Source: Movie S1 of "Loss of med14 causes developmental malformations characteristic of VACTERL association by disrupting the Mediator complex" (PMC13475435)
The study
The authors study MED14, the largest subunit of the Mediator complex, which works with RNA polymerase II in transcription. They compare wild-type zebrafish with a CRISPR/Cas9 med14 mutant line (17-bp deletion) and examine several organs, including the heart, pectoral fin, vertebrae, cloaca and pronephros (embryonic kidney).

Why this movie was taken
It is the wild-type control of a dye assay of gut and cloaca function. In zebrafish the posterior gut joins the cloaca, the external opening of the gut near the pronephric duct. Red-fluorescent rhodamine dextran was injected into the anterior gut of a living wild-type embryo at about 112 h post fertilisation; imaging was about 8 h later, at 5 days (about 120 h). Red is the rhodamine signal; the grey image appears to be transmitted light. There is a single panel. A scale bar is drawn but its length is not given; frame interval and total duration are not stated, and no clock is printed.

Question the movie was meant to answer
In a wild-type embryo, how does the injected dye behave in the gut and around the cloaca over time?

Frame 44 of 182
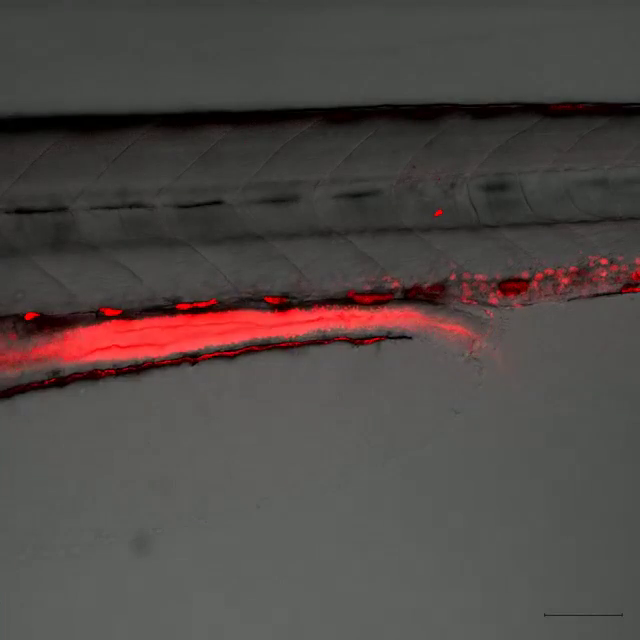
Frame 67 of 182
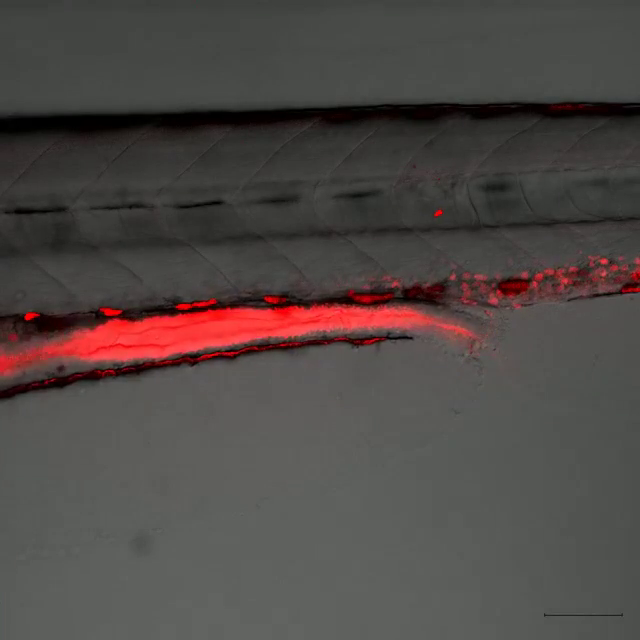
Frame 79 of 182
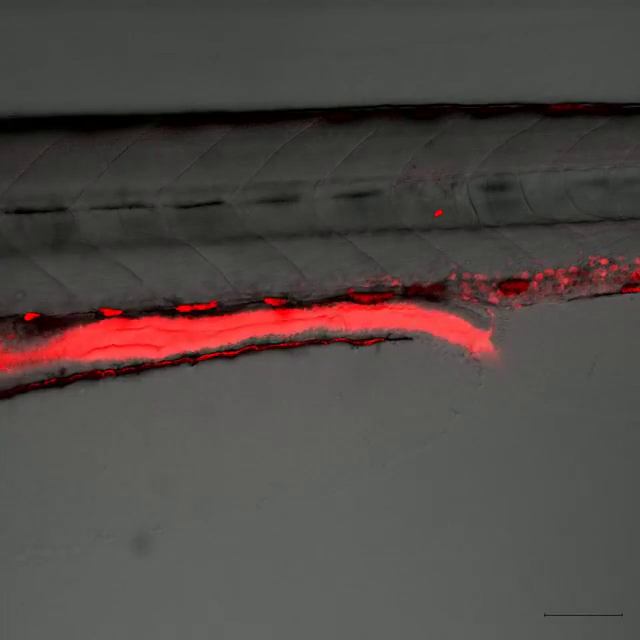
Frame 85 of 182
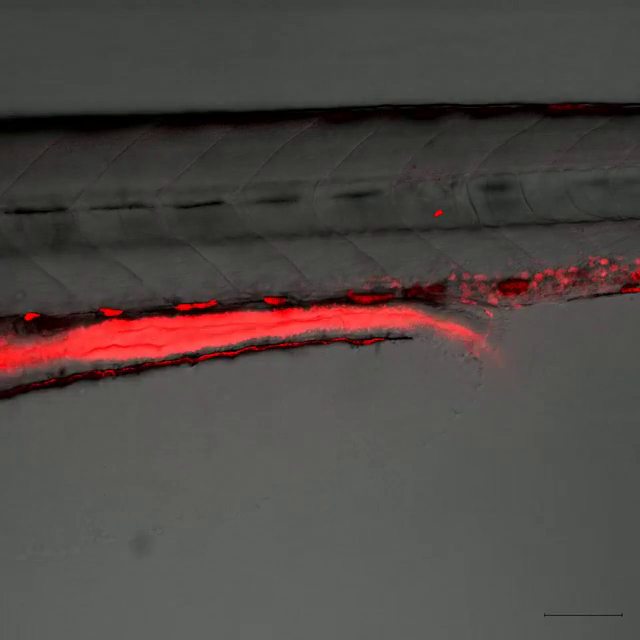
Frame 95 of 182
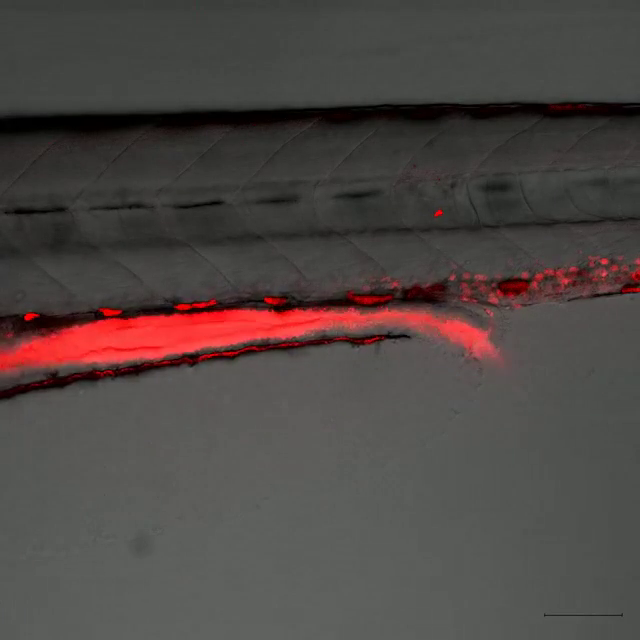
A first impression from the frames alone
Vent openings cluster on a steady wave rhythm, so something gates which beats expel. Seen: waves recur about every 10 frames (10.4 on average in the notes). Several stop at the bend (44-78), then successive waves open the outlet (about 79, 90, 100, 109, 119, with a small flare near 132). One fails near 142, one opens broadly at 150, and none opens it from 161 to 182. Distal filling alone does not predict opening: the distal segment is well filled at 63-68 without opening and similarly filled at 109 and 119 with opening. Known: smooth-muscle and interstitial-cell rhythms can persist while enteric neurons modulate contraction and outlet tone. Inference: a slower excitability or reflex cycle is superimposed on the pacemaker. One animal and few bouts, so clustering by chance is possible.

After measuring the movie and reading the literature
Only some gut waves push dye out
In one normal zebrafish larva, squeezing waves reach the end of the gut about every ten movie frames, but only 5 to 8 of 17 clearly push dye out; those waves are also the ones that fill the last bend most, and this film cannot show whether a separate control decides which waves succeed.

What this film cannot show comes first. A gate on the gut rhythm needs openings that cluster, a filling measure that comes before the opening, and more animals. Clustering is not significant in any version of the test, but 17 beats give only 13 to 63% power against a persistent gate. Filling and opening often change within one image. There is one wild-type larva. So the gate is neither supported nor excluded.

The beat is real. Waves enter the visible hindgut every 10.2±1.1 frames and reach the bend every 10.3±1.1. Every fifth frame is a repeat, so a beat is about eight images; the rhythm survives their removal.

Selective venting is real too. Dye at the outlet rose clearly on 8 of 17 arrivals. In three of these the clear rise came only with a strong local squeeze of the terminal hindgut, at about 33, 94 and 153. Without those, 5 of 17 waves vented clearly. The first reader merged squeezes with waves and began after the openings at 33 and 37.

The reader's key comparison is wrong as measured: the bend was about half as wide at 63-68 as at the peaks of 109 and 119. Peak filling goes with outflow (rho 0.90; 0.89 without squeezes). I do not take this as cause. The two regions adjoin, and windows placed without regard to waves can give the same correlation. Filling before the wave predicts poorly and does not separate the opening at 118 from the failure at 140. The wave at 150 filled the bend almost as much as those that vented, yet gave little outflow until the squeeze.

A second moving larva, a rescued mutant, vented on 5 of 10 fillings, again with more outflow at higher filling but with overlap, and with no steady rhythm found. Three blocked larvae barely move and test nothing.

The source paper mentions peristalsis and scores excretion by stills and animal counts; the enlarged panels hold no time course. The nearest work, PMC8821699, already describes weak regular distal waves and rarer strong contractions in larval zebrafish, with descending waves accompanying expulsion. What remains new is a beat-by-beat venting count in two larvae. Peristalsis of varying strength with occasional squeezes is the simplest reading, about even odds; an outlet with its own changing state remains open.

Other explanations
1. A slow excitability or reflex gate on top of the pacemaker (first reader). About 18%. For: peak filling itself is serially related (lag-1 0.50, p=0.006); failures at 160, 170 and 180 follow one another. Against: clustering of openings not significant in any test; outlet gain itself has lag-1 -0.05. The tests are underpowered, so it is not excluded. The drift also fits emptying of the reservoir after 153.

2. Outlet relaxes first, letting the bend fill. About 15%. For: same correlation expected; filling before opening is a weak predictor; 118 versus 140 had similar pre-wave filling. Against: nothing decisive at this sampling.

3. Two motor patterns, with strong squeezes doing most of the venting. About 14%. For: 3 of 8 openings over 10 units need a squeeze; PMC8821699 describes weak regular and strong rare contractions. Against: 5 of 17 waves open without one.

4. Imaging or encoding artefact. About 3%. For: every fifth frame repeats, stepwise changes, bright lumen near saturation. Against: rhythm persists at 8 unique frames, and mmc5, with the same frame count and size, is static.

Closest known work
Nearest: PMC8821699 (opened), larval zebrafish gut calcium imaging. Same: regular weak caudal waves in the distal intestine (1.1-1.7 cycles/min, 4-8 dpf), distinct slower strong events (mean interval 175±105 s at the bolus), descending waves with expulsion, and two neurons near the anus whose stimulation arrested its movement. Left as new: only the beat-by-beat count of which waves vent a liquid dye, in one wild-type and one rescued larva; I found no such count in the passages read.

PMC11611181 (opened): anterograde posterior waves and mixed-direction 'rectal waves' at 7 dpf; no expulsion score in the passages read.

PMC8874353 and PMC10245550 (opened), chick embryo: wave arrival coupled to cloacal contraction (95.7% in one measure); artificial waves triggered it with median 77.8%, average 51.5%. Differs: explanted gut, contraction rather than outflow.

PMC7426641 (opened): zebrafish dye excretion and blocked cloaca; no rhythm analysis in the passages read.

PMC3997013 (abstract only): distension-driven neuromechanical loop, rabbit colon.

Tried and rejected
Clustering by runs test, a check at six cuts, a check at three cuts with squeezes removed and three with proximal-keyed windows: none significant; power 13-63%. Predictors that failed or were weak: upstream constriction (rho 0.31), pre-wave d1 (rho 0.45), strictly pre-opening d2 (rho 0.40); constriction plus pre-filling reached rho 0.57, p=0.018, but was chosen after the fact (pre-wave d1 also). Arbitrary-phase windows as a null for the filling correlation: it reaches 0.89, so I dropped the filling correlation as proof of cause. mmc7 rhythm: none found. Arrivals and mmc7 fillings were picked by eye, not blind; proximal-keyed windows were the check. A first run of the added tests failed on a syntax error. Tests that cannot be run here: more wild-type larvae, neural block, calcium imaging, conversion to seconds.

